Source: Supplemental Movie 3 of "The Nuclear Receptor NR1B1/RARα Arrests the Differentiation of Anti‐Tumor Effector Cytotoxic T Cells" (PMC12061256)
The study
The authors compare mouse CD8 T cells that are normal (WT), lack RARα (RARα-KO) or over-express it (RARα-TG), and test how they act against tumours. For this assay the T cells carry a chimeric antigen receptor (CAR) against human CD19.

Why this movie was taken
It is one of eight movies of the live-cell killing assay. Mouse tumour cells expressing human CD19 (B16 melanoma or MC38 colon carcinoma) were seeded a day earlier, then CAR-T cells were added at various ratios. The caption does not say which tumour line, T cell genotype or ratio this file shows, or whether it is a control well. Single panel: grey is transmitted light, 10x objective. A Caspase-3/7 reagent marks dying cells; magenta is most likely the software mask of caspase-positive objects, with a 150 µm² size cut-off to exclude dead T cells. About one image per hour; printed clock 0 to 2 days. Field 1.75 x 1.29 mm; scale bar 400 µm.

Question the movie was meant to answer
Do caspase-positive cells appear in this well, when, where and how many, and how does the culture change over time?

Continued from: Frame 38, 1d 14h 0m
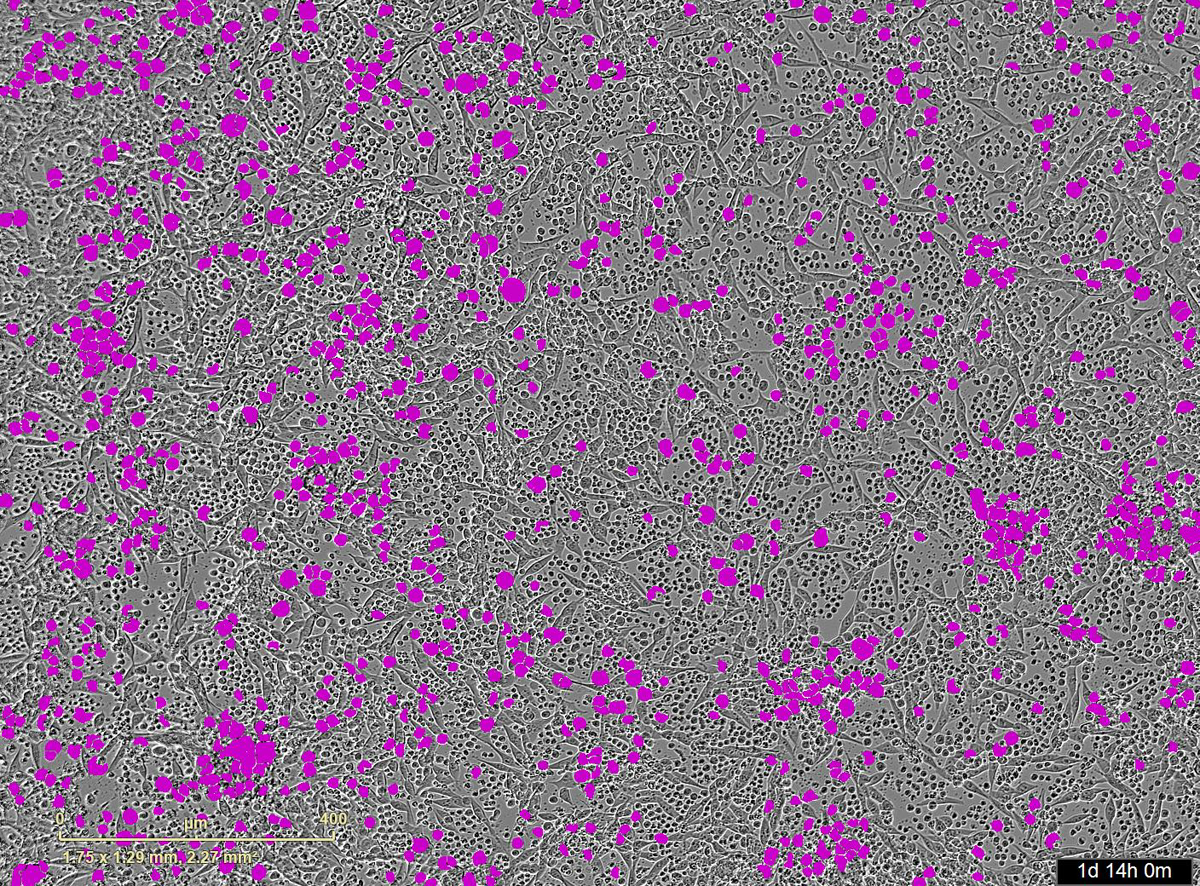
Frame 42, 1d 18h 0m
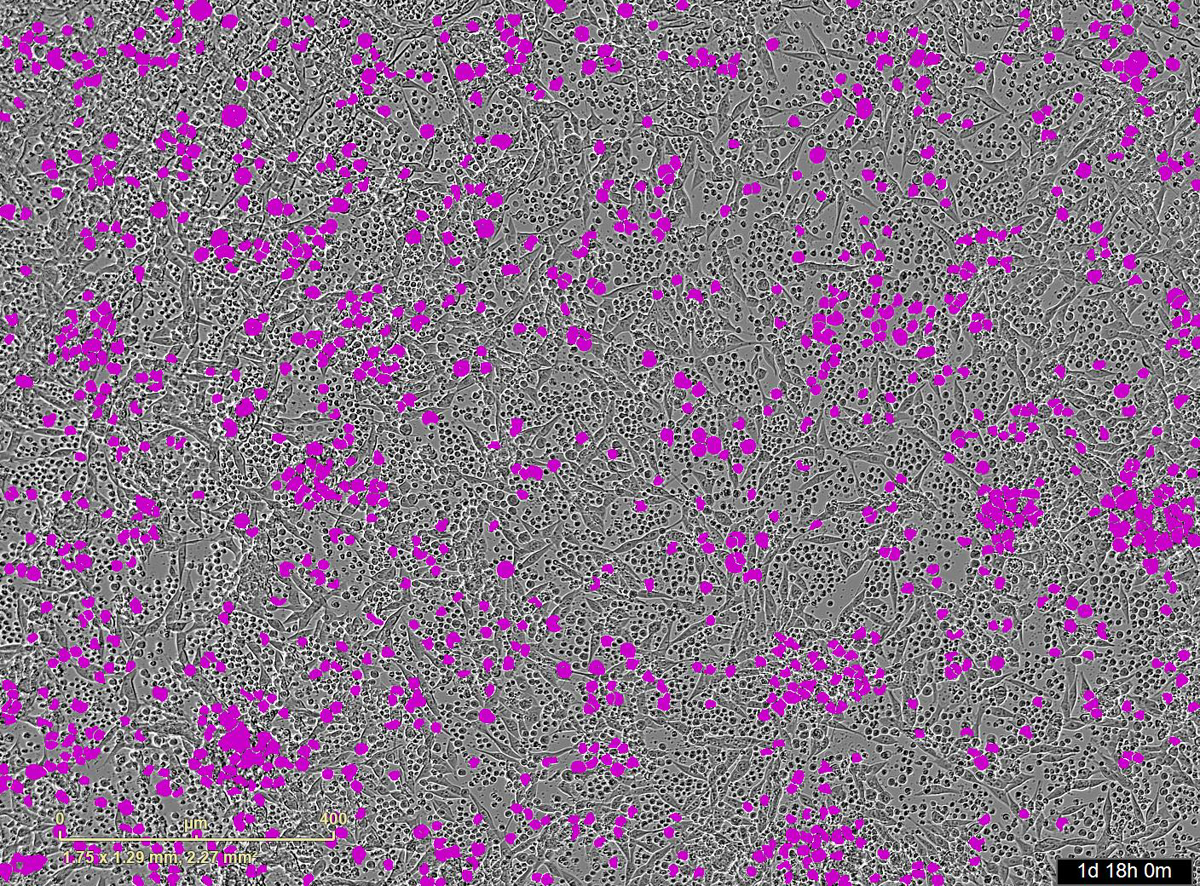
Killing stays close to its plateau, with caspase-3/7-positive objects drifting from about 635 to 665 over four hours, but the signal of dead tumour cells is now seen to end. The largest positive in the upper left half, 35-40 µm across, keeps its place at 15 h, shrinks by 16 h and is gone by 17 h, and the pair in the left-hand gap breaks into small pieces by 18 h. Dead tumour cells probably detach, rupture or lose reporter after many hours; another large positive nearby still persists, so this lifetime varies. Clearance therefore contributes to the plateau alongside retention.

Left of centre, positives move back from the broken rim over part of the core, but still cover less than half of it at 17-18 h, through new deaths there or inward crowding of dying cells. The left-edge group is dense until 16 h, then loosens, while the bottom-edge group tightens slightly.

Unmarked spindle cells remain attached among abundant T cells, without broad thinning of the layer.

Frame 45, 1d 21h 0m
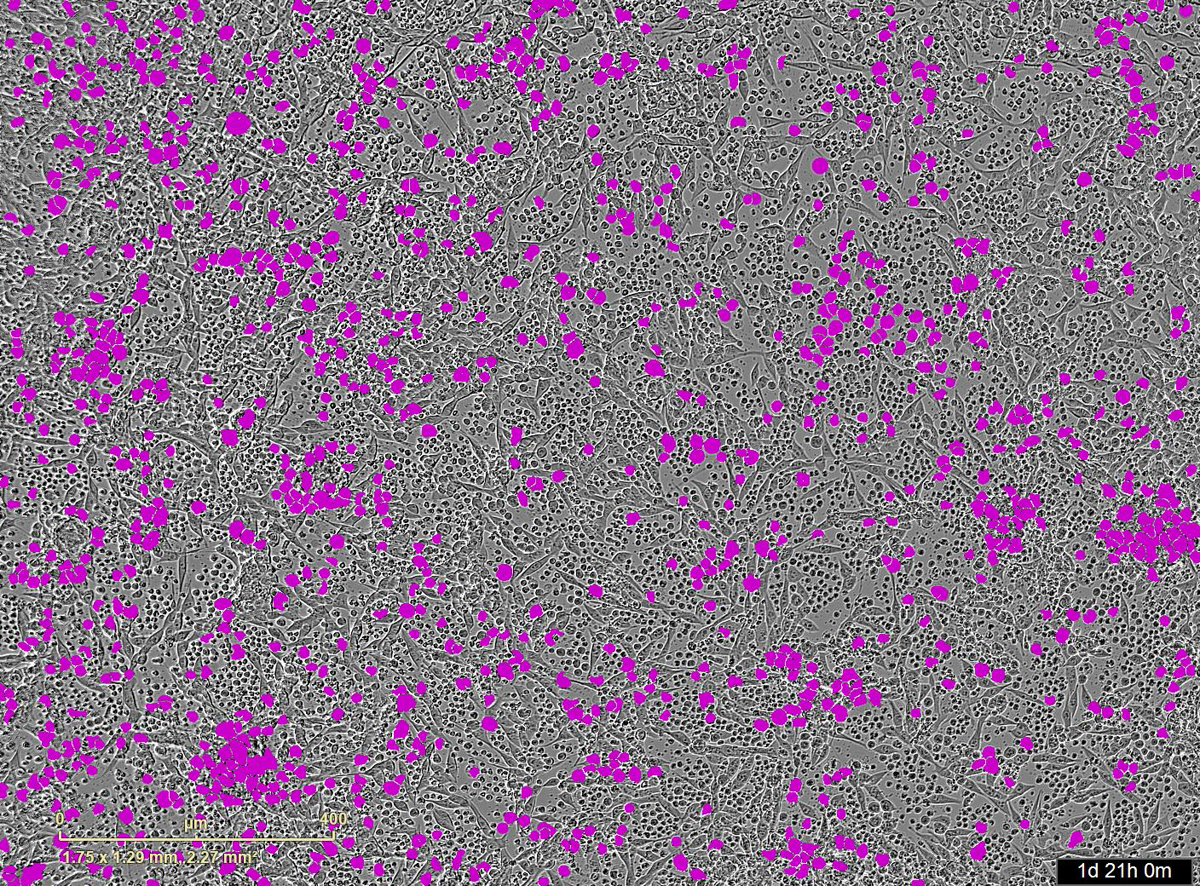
Caspase-3/7 activation stays near its plateau across the well, at about 640-665 objects, but dying cells become more numerous in the upper left, where tumour cells had formed dense, aligned sheets. Positives there rise from about 55 to 73 between 18 and 21 h, mostly as small marks. T cells may now be reaching more targets within these sheets, although many marks are small enough to be dying T cells. The gain is local, and long unmarked spindle cells still lie among the positives.

Elsewhere, T cell-rich sites keep remodelling. The bottom-edge group, tight at 18 h, loses positives and opens, probably through dispersal, detachment or signal loss. The left-edge group becomes compact again. Left of centre, positives open out by 21 h around part of the grainy core, so its partial filling at 17-18 h was temporary rather than lasting spread of death into it.

About three in four marks keep their place for an hour, and the remaining large positive in the upper left half holds its place throughout, so much of the signal comes from cells that died earlier.

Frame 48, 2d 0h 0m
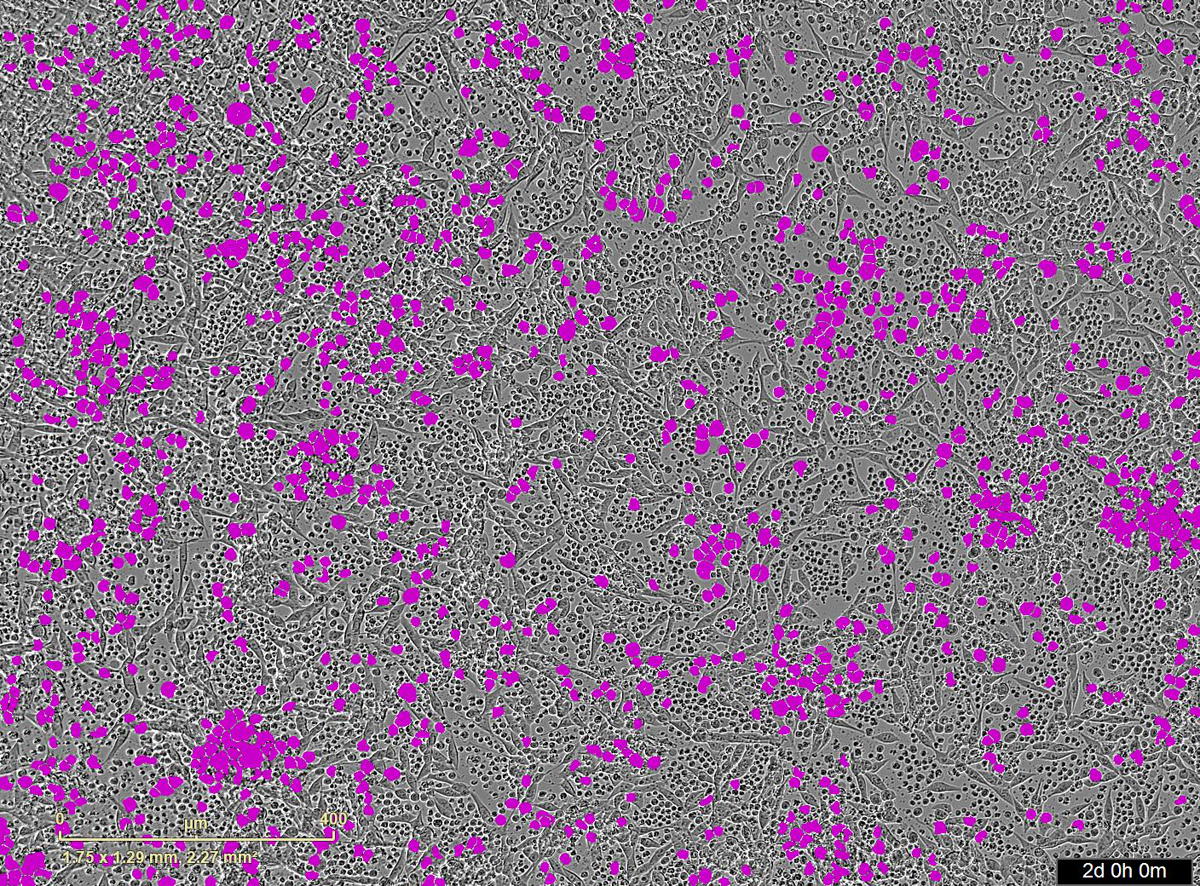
Two days into co-culture, T cells and tumour cells still coexist. Caspase-3/7-positive objects creep up to about 700, from 660 at 21 h, and the gain in the upper left persists. T cells may be reaching more targets in the aligned sheets, but many marks are small enough to be dying T cells, and the last step comes in a single frame.

The left-edge group is compact through 23 h, then loosens, whereas positives re-enter the left-of-centre core briefly at 22 h and thin again by the end. The lower-left and right-edge sites stay dense, so T cell adhesion or trapped dead cells probably maintain them. The large upper-left positive still keeps its signal after some 16 h.

In the left-hand gap, a long unmarked spindle cell holds its place for three hours among many T cells. Small round cells are now about twice as numerous as at 12 h, consistent with T cell division. Death here is therefore widespread but incomplete: it rose fastest in the first 12 h, slowed through 24 h and then only crept up, without clearing the tumour layer. A well without visible T cells now has about 280 positives, many in clumps, so late deaths can no longer all be credited to T cells. The movie alone cannot tie them to RARα status, ratio or CAR-specific killing.

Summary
CAR-T cells are expected to bind CD19 on tumour cells and deliver perforin and granzymes, activating caspase-3/7. At 0 h the well holds attached, mostly spindle-shaped tumour cells with no marked deaths. T cells have arrived by 1 h, when tumour cells have retracted, and gather on tumour cells and each other by 2 h. By 8 h the tumour cells have spread again; similar retraction in a well without visible T cells points to disturbance. Caspase-positive objects rise from about six at 1 h to about 175 at 8 h, 400 at 12 h, 490 at 15 h and 600 at 24 h, then creep to about 700 at 2 d. In the first day most marks change place or vanish hourly; by the end about three in four stay put, so the late plateau is largely retained signal, with some new death and clearance. Deaths concentrate in a few lasting T cell-rich sites, but attached, unmarked spindle cells remain widespread at 2 d. Killing and survival therefore coexist, without clearance. In other work most single T cell contacts with B16F10 cells were survived (PMC8410835), which would fit.

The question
The movie answers when, where and roughly how many clearly, but the cause only partly. Caspase-positive cells are absent at 0 h, perhaps because the reagent was not yet present; the six at 1 h match a well without visible T cells (five). They rise fastest between 8 and 12 h and more slowly until 24 h. They occur throughout the well, densest in the lower-left, left-of-centre, left-edge and right-hand clusters (12 h, 1 d 3 h, 1 d 13 h, 2 d). The culture meanwhile fills with small round cells and spindle-shaped survivors. The well without visible T cells has about 6 positives at 12 h, 20 at 24 h and 280 at 2 d, so T cells account for nearly all the first day's signal but a less certain share later. Two other wells with at least as many small round cells have only about 55 and 200 at 12 h, so T cell presence alone does not set the pace. The counts are objects present, not cumulative deaths: neighbours merge, old signal persists, and dying T cells may pass the size cut-off. As the wells' conditions are not stated, neither RARα status nor CAR-specific killing can be judged.

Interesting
1. The lower-left, left-of-centre and right-edge death sites match tumour clumps already present at 0 h, after a field shift of about 45 µm. Clumps may retain T cells and concentrate killing, or trap dead cells. In the well without visible T cells, clumps also become positive, but mainly after 24 h, so T cells may hasten death that clumps are prone to. Labelling each cell type and seeding clumped versus dispersed tumour cells would test this.

2. Small round cells about double between 12 h and 2 d, look rounder and less polarised, and the whole culture becomes less mobile after 24 h. Activated T cells may be dividing while slowing down. Crowding contributes, since the well without visible T cells also slows; medium acidity could too, as lactic acidosis reduces T cell motility and killing in other work (PMC7753121). The change is clear, its meaning uncertain: rounding, focus or rounded tumour cells could inflate the count. A T cell division dye, a pH reading and minute-scale tracking would help.

3. Caspase signal lasts for very different times: one large positive vanishes by 1 d 17 h after about 11 h, while another nearby persists for some 16 h to 2 d. Dead cells may differ in adhesion or membrane rupture. I am fairly sure of the difference, less of its cause. A membrane-integrity dye and nuclear-labelled tumour cells would separate these.

